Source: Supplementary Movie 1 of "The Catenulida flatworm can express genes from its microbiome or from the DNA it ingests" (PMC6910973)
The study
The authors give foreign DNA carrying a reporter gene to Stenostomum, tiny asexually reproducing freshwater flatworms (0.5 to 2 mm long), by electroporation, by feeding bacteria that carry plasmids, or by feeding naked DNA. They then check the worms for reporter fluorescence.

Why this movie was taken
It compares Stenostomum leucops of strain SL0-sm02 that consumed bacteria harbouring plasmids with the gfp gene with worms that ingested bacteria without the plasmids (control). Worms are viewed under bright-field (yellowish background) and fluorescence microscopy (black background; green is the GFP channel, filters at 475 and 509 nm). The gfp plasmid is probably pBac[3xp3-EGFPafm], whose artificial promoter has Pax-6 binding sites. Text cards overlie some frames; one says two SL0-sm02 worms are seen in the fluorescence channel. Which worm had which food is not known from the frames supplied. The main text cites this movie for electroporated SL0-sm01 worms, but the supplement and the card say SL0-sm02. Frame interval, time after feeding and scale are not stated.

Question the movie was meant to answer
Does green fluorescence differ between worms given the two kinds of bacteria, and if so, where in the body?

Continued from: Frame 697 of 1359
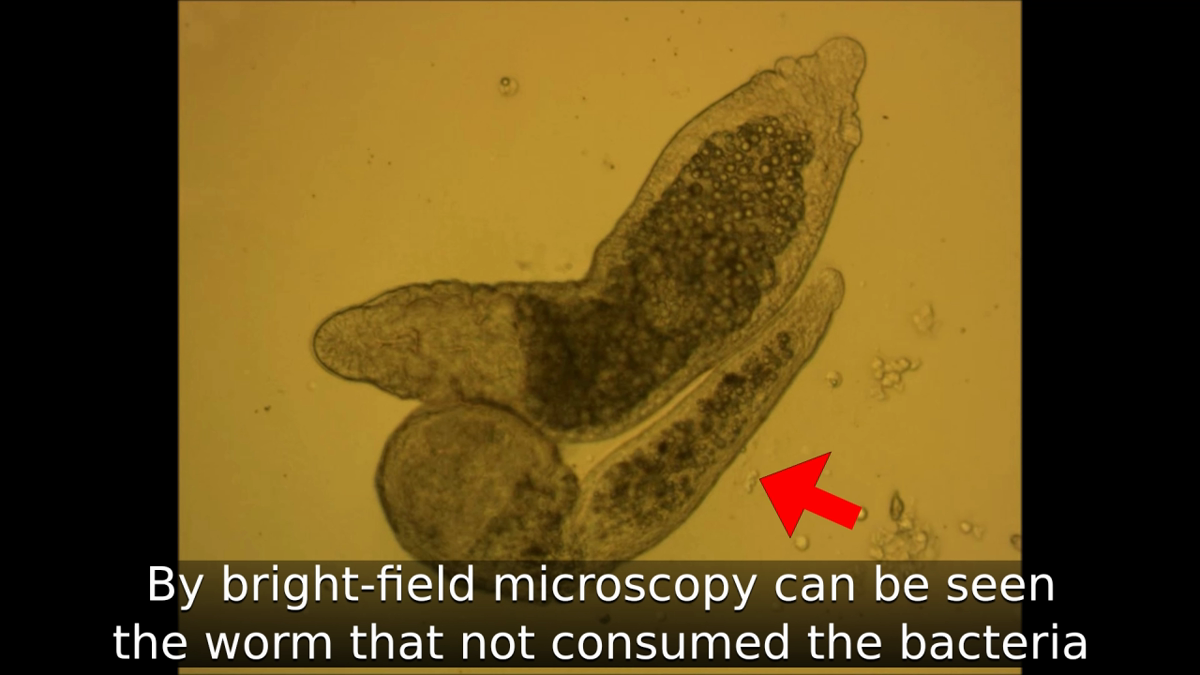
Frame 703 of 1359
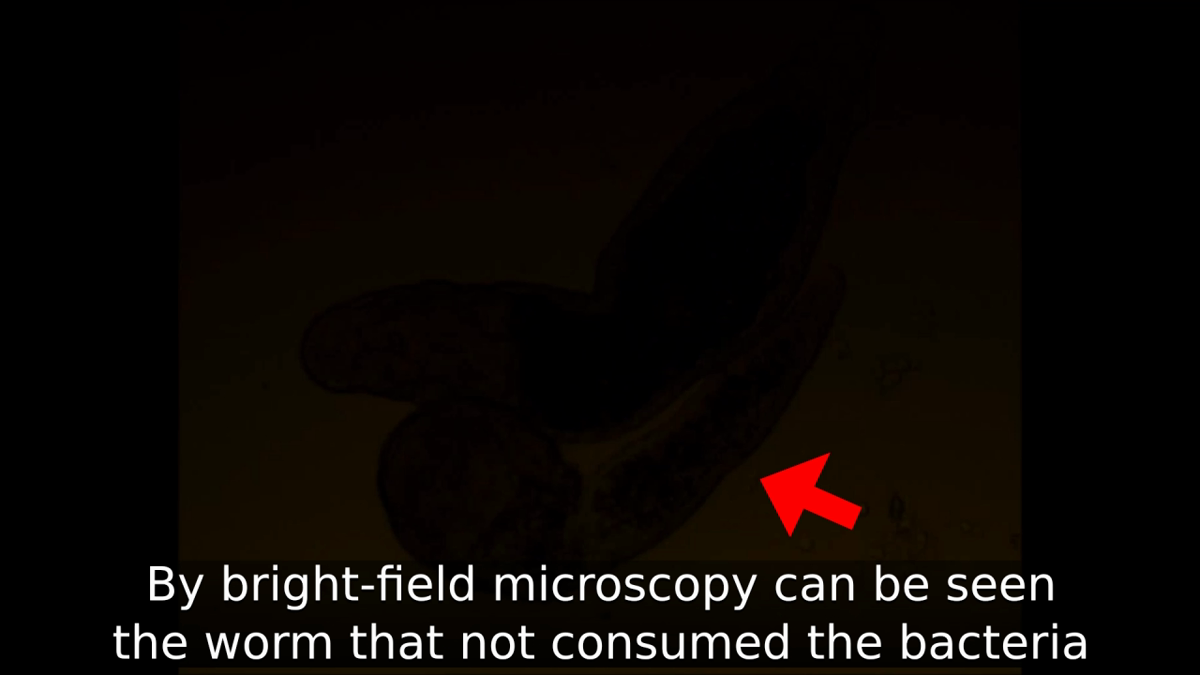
Both worms nearly hold their pose while the transmitted light is cut. The plasmid-fed worm's head reaches slightly further forward, probably continuing the circular-muscle extension already under way, while the control keeps its head balled and its tail stretched along its neighbour's flank. The darkening belongs to the lamp, so neither animal has changed its tissue or lost contents.

The last dim light shows how strongly the loaded gut blocks transmission: the plasmid-fed worm's gut turns almost solid black while its gut-free head and margins still pass some light. The control's sparse gut blocks less. This supports my suggestion that gut contents could mask emission from tissue behind them.

No GFP-channel emission is visible in either worm yet, but excitation may not be on, so this is not evidence of absence. The useful point is that both worms lie side by side with known positions. If fluorescence follows, the control can be sought directly, testing whether it is truly dark.

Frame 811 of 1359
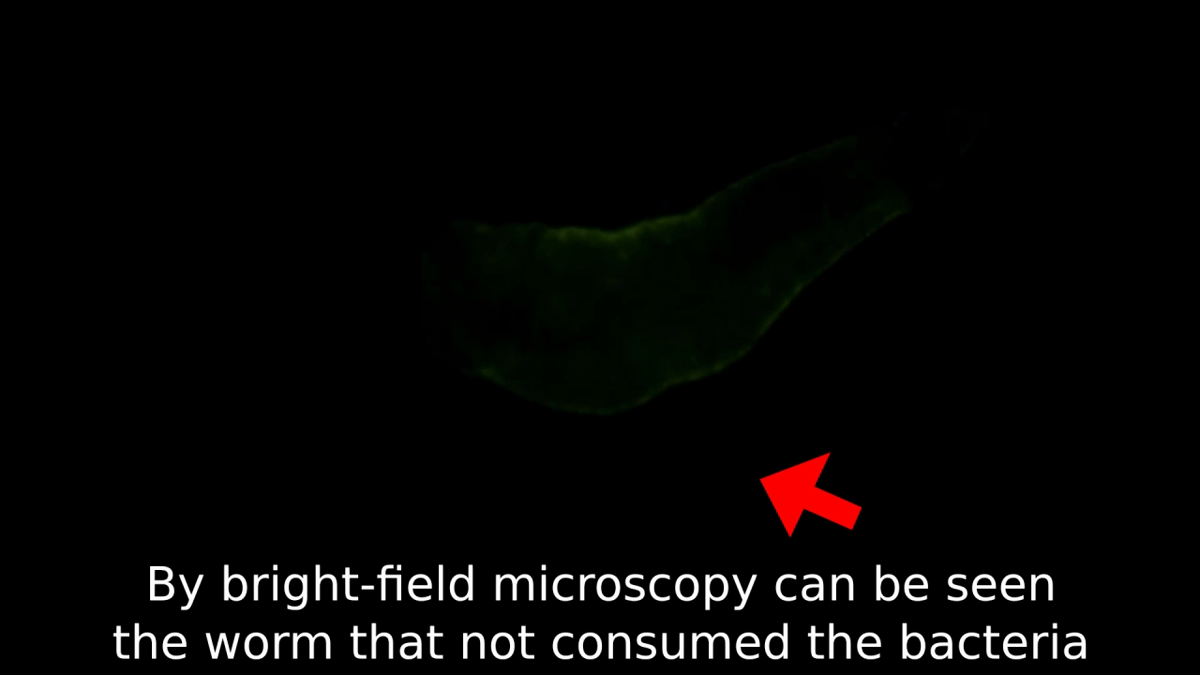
The plasmid-fed worm probably re-extends from a strong contraction, and the GFP-channel signal travels with its body. Position and bulk suggest its identity, though the blank interval prevents continuous tracking. A compact oval lengthens, its presumed hind end narrowing into a slim extension with a barely emitting tip while the broad front stays blunt, as circular muscle squeezing would produce. Emission rises throughout the worm as the view returns, so restored illumination or a video fade is likelier than new GFP.

Pale margins border a darker interior, clearest in the hind trunk, which fits gut contents masking emission; edge-on viewing may add to the rim. The brightest side changes from a broad lower-flank patch to the concave margin opposite, weakening my earlier idea of a lasting flank difference and favouring posture or rolling.

No second outline emits where the control last lay, supporting a difference between worms. But the control may have moved, and weak autofluorescence could escape detection in this dim view.

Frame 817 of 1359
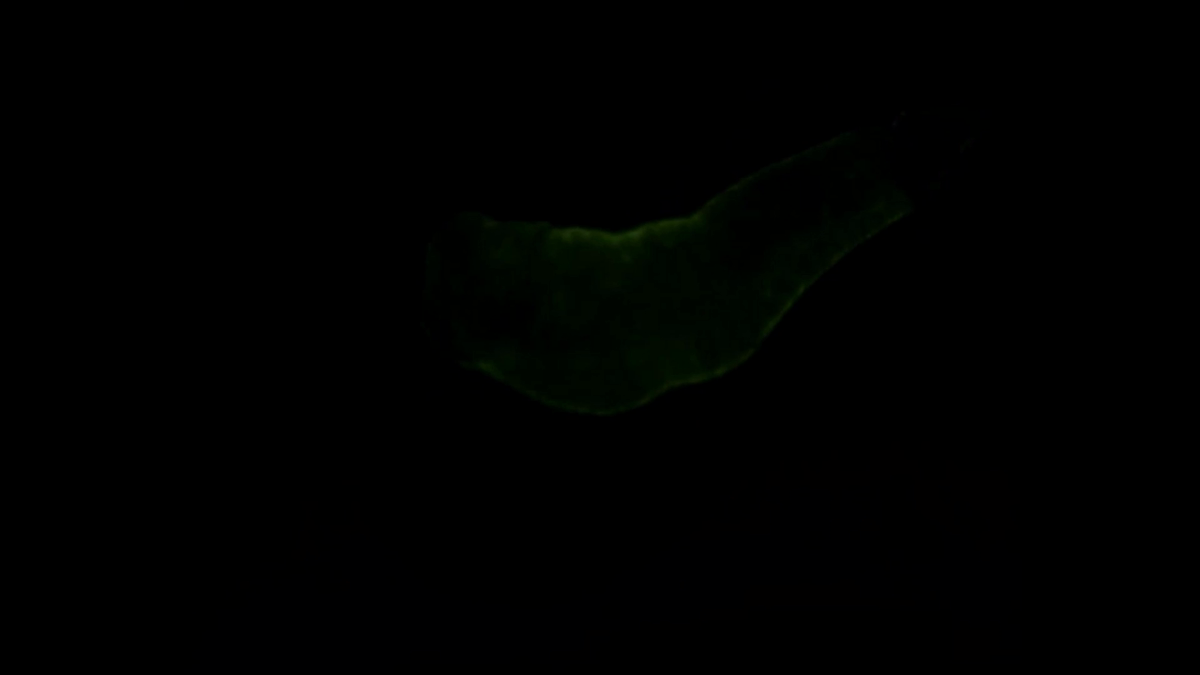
The plasmid-fed worm rests almost still, keeping its blunt broad end, shallow bend and slim extension, so its muscles are probably holding tone after the earlier re-extension. Its emission does not visibly rise or spread, giving no sign of new GFP.

The trunk emits throughout, most strongly along the concave margin and in a thin line on the opposite side, with darker patches inside that may be absorbing gut contents. The head is recorded at a little under half of the front trunk's signal, and the slim tip almost not at all. All these signals lie close to the recording's floor, where weakly emitting tissue drops out first, so the contrast between trunk and ends is probably exaggerated. A larger share from the gut-bearing trunk, and so food or gut autofluorescence, remains possible; tilt or thin tissue could also weaken the ends.

No second worm-shaped emission appears, though the same floor would hide a weak one. The control is therefore much dimmer or has moved away, and only transmitted light can settle which.

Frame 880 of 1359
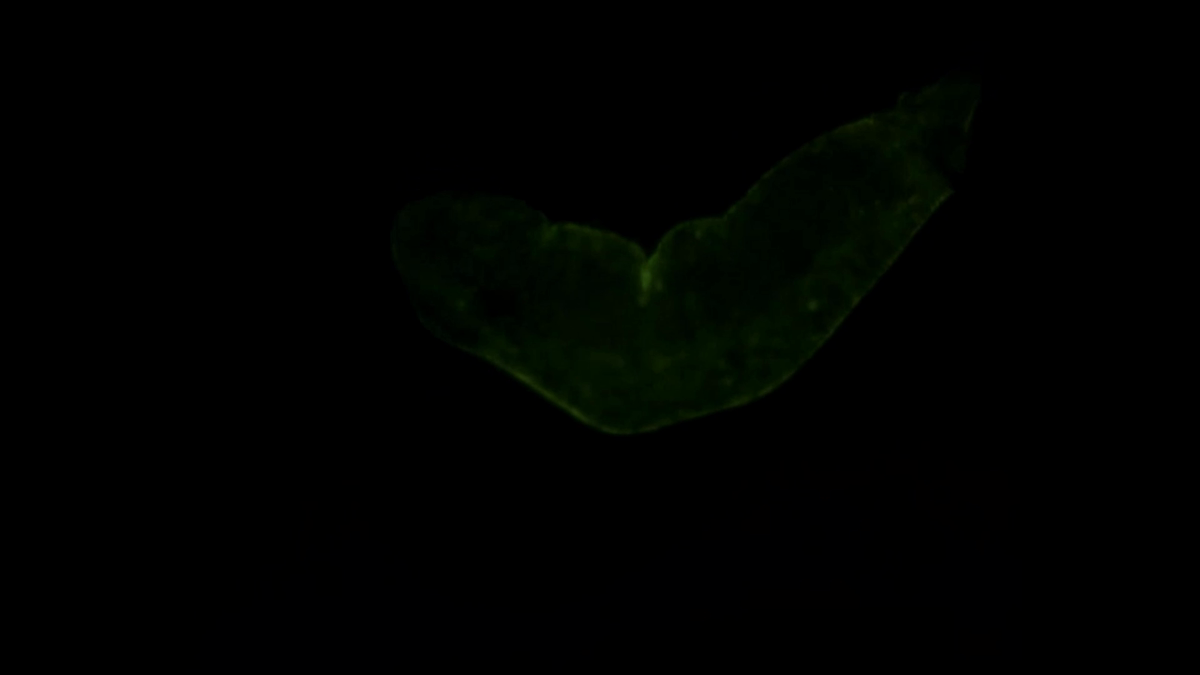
The plasmid-fed worm folds its mid-trunk into a V. Longitudinal muscle on the concave side probably shortens and buckles the body wall inward, first into two shallow notches, then into one sharp central cleft that deepens while the outer wall stays smooth. The head swings up as a narrow lobe, then rounds and lowers while the bend remains, so head and trunk muscles can act separately.

The cleft becomes the brightest line as the wall folds against itself, supporting stacked or edge-on surface tissue, rather than local GFP synthesis, as the cause of bright margins. Along the outer hind flank, dark round pockets appear within an emitting mesh, with a few bright points. If these are the gut droplets, most are not the source, weakening lipid autofluorescence but not food or gut-cell emission.

The tail, almost lost before, now emits visibly as the whole worm brightens, so it had been hidden by the recording's floor; head and tail reach roughly 40–50% of the front trunk's signal. The overall brightening probably reflects illumination or exposure. A small dark spot near the head–trunk junction again fits the pharynx. No second worm emits.

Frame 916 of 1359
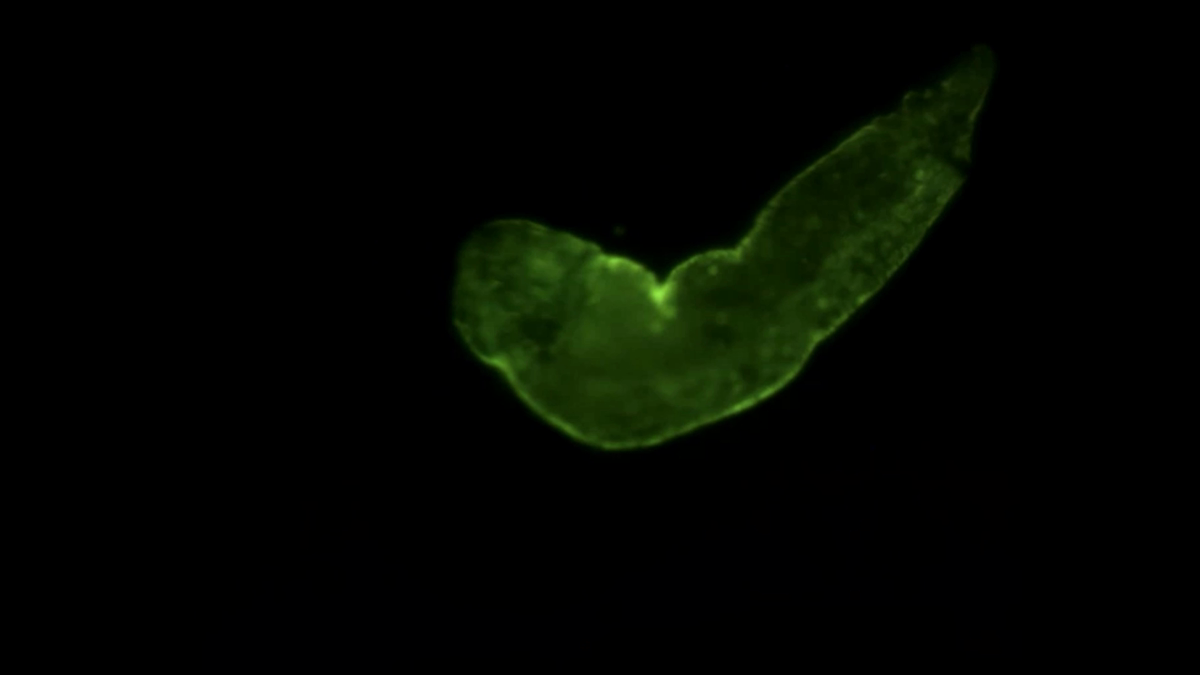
The plasmid-fed worm pushes its head out and then quickly pulls it back, while its tail stays nearly in place. The head first lowers and narrows into a cone, broadens while still extended, then shortens and swells into a wide knob as longitudinal muscle probably contracts. The mid-trunk cleft first opens slightly, then deepens during the head's extension, and relaxes into a shallower V as the head retracts. The anterior trunk probably bulges as fluid and tissue are pushed back into it. A second notch persists behind the cleft.

Emission jumps late across the whole worm, more than doubling within a few frames, so a change in illumination or exposure, not new GFP, probably explains it. With the recording clear of its floor, the head emits at about 90% of the front trunk's signal and more than the hind trunk, in a coarse patchwork with no brain-shaped focus. Because the gut does not enter the head, gut contents cannot be the only source. The hind flank keeps dark pockets in an emitting mesh. No second worm shows even at this higher signal, strengthening the contrast if the control is still in view.

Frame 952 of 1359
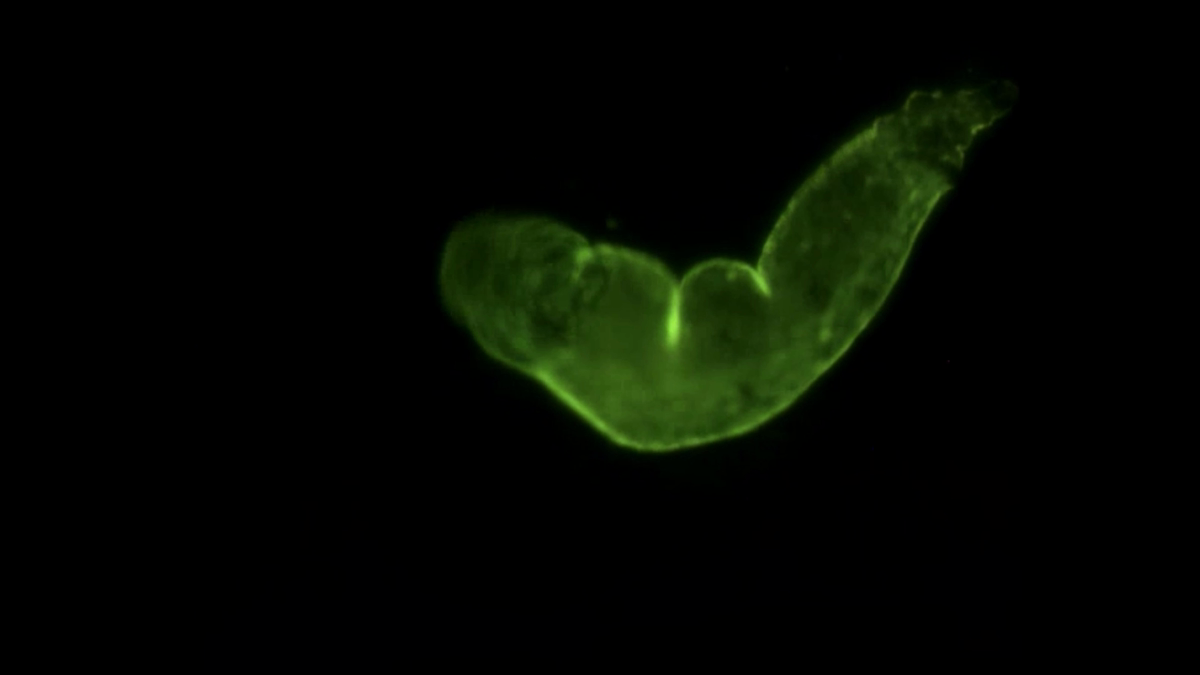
The plasmid-fed worm tightens its bend until opposite faces of its body wall almost touch, probably by longitudinal contraction along the concave side. The shallow V closes into a deep slit and the second notch sharpens behind it, while the convex wall stays smooth. Stenostomum divides by paratomy, but a constriction at a division plane should encircle the body, so these one-sided clefts look like folds. The slit brightens as it closes, again favouring doubled body wall over local GFP synthesis.

The head first lifts and narrows, creasing at its inner junction with the trunk, then swings outward, broadens and loses focus. Its later dimness therefore need not mean less GFP. The tail shortens and crumples, and emission traces its wrinkles as a mesh around dark gaps, consistent with signal in surface tissue; its tip stays faint.

The dark pockets along the hind flank become less distinct as it curves, so focus or rolling may affect them, and their identity as gut droplets remains uncertain. No second worm emits.

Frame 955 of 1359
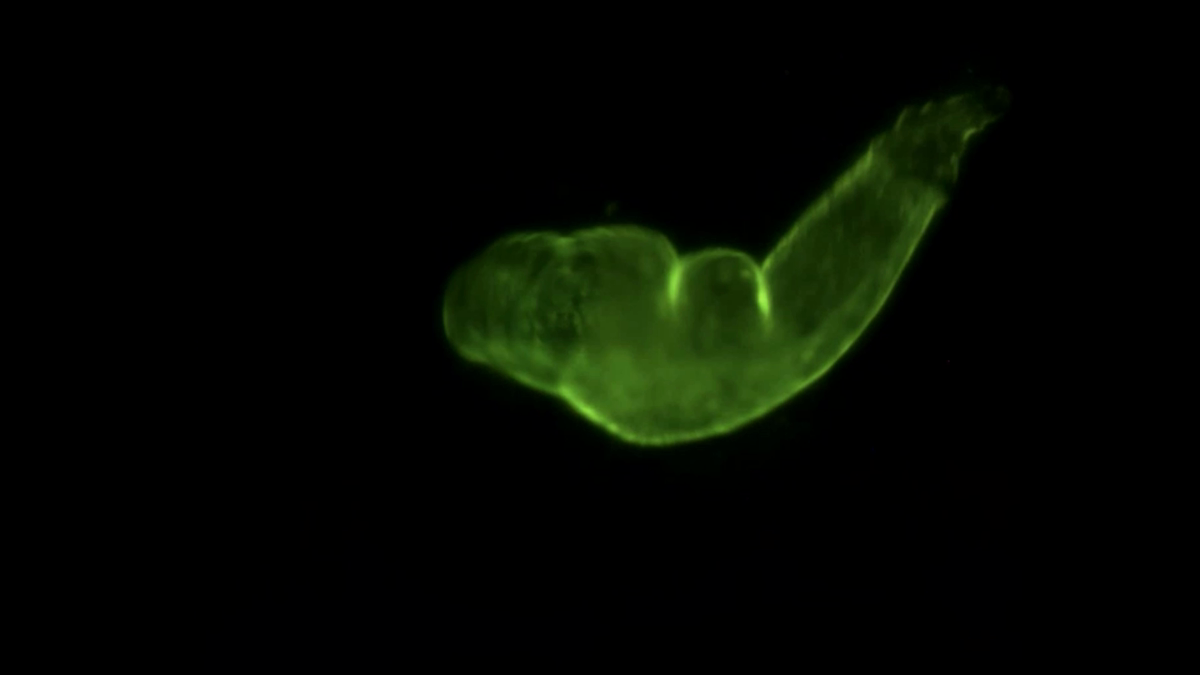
The plasmid-fed worm shifts its bend backward: the mid-trunk cleft shortens and opens at its mouth while the notch behind it deepens into a slit. Longitudinal muscle probably relaxes at the first fold and shortens more at the second, so the concave wall is controlled in separate stretches. The hind trunk straightens and thins as the anterior trunk swells, as if circular muscle squeezes fluid and soft tissue forward, though rolling may contribute. The swollen front smooths the crease at the head–trunk junction.

Bright signal follows the folds, shortening at the first and lengthening at the second within a few frames. This is strong support for doubled or edge-on body wall, not local GFP synthesis, as the cause of these bright lines.

Faint crosswise bands appear in the head, probably wrinkles brought into focus, and dark patches remain at its junction with the trunk, near the presumed pharynx. The crumpled tail changes little, and no second worm emits.

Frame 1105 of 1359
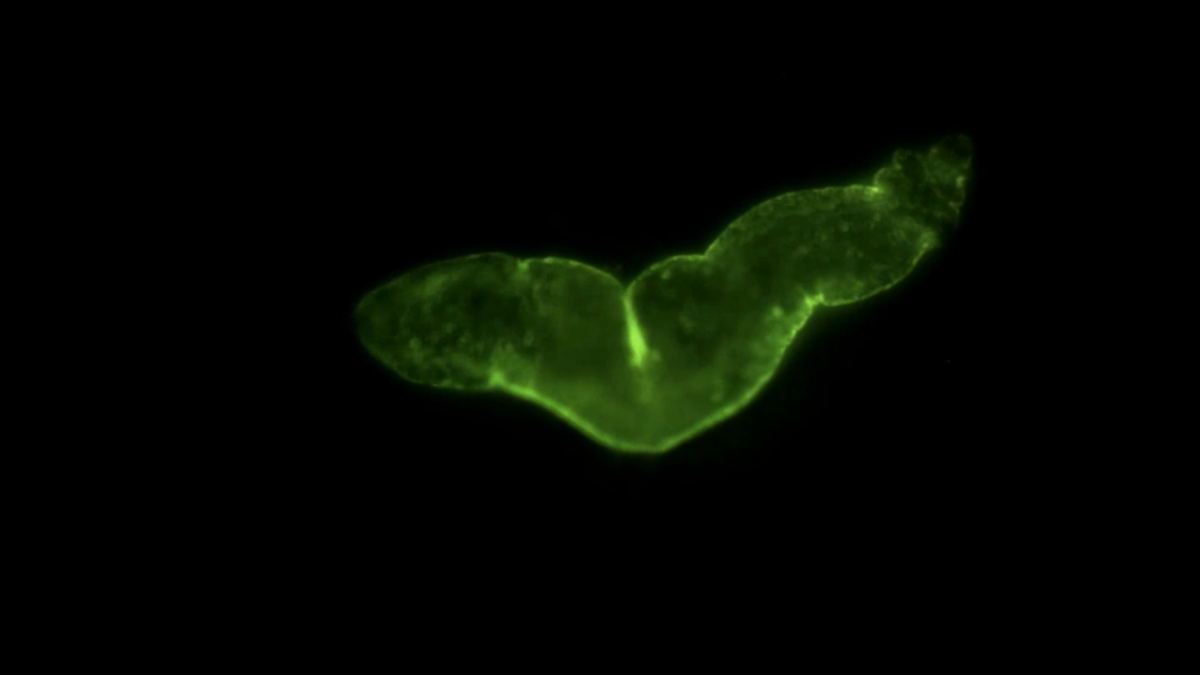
The plasmid-fed worm moves its main fold forward again and adds a counterbend, becoming S-shaped. Its trunk first straightens, flattening the mid-trunk cleft while the rear slit stays deep. The rear slit then opens as the front one closes into a long cleft, and the outer wall of the hind trunk, smooth until now, puckers into a notch. Longitudinal muscle probably relaxes at the rear inner fold and shortens at the front one and on the outer flank, so opposite sides are driven separately.

The bright lines again switch with the folds, and emission rises at the puckered flank, as doubled body wall predicts. The hind trunk now has notches on both sides, but they are offset and one shallows as the other forms, favouring bending over a paratomy furrow.

The worm then largely holds this pose while its head, having swung up blunt, lowers and stretches into a cone. Fine points scatter through the head and hind trunk, probably granules or cells brought into focus, without a brain-shaped cluster. No second worm emits, but a faint glow spills from the convex wall for about a third of a body width, much further than from the concave side. Light scattered into an unseen neighbour lying there would explain this, although out-of-focus tissue may contribute.

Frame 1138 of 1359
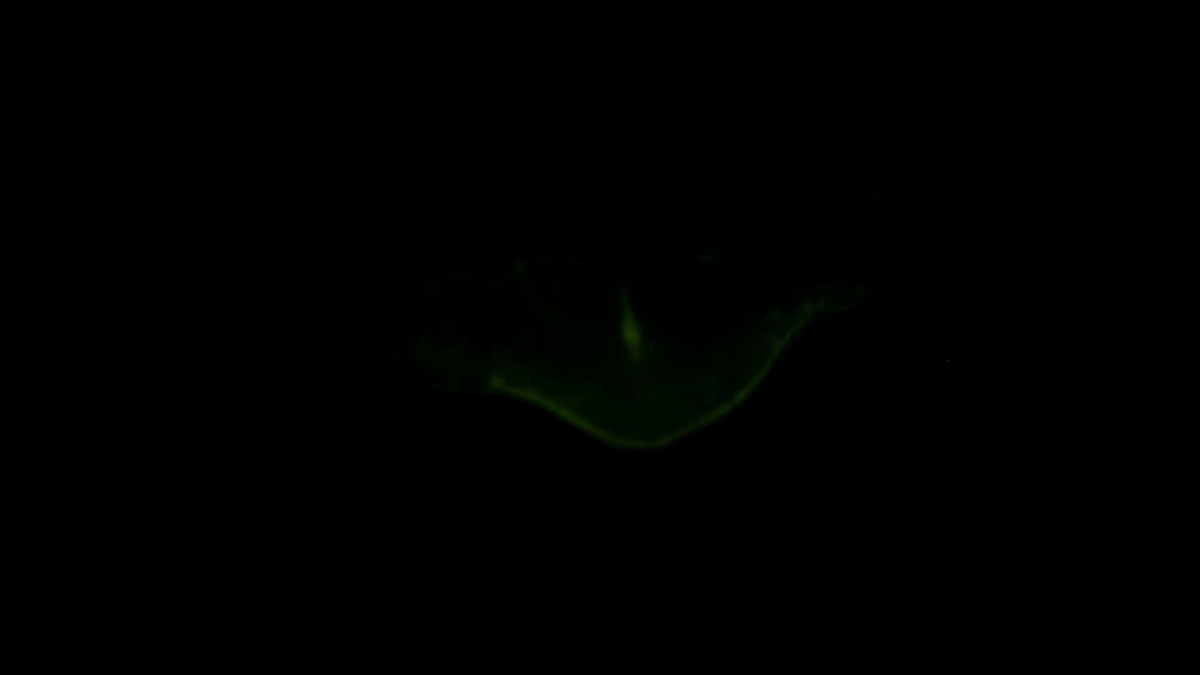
The plasmid-fed worm holds its S-shaped trunk almost still while its head makes one small stroke, retracting and rounding slightly before extending again. The mid-trunk cleft follows, becoming shorter and wider as the head draws back, then longer and narrower as it re-extends. This repeats the pairing seen in an earlier, larger head stroke, so fluid and soft tissue probably shift back to fill out the fold when the head shortens. The other notches and crumpled tail barely change, so the coupling is mainly anterior. Finer grains appear across the head, probably through refocusing, without a brain-shaped cluster.

The whole worm then dims abruptly, far too fast for GFP breakdown, so excitation is probably being cut or the video faded. The cleft and convex wall remain visible longest. That wall is smooth and unfolded, so doubling cannot explain its brightness; edge-on viewing or stronger emission in that tissue is needed. No second worm emits.

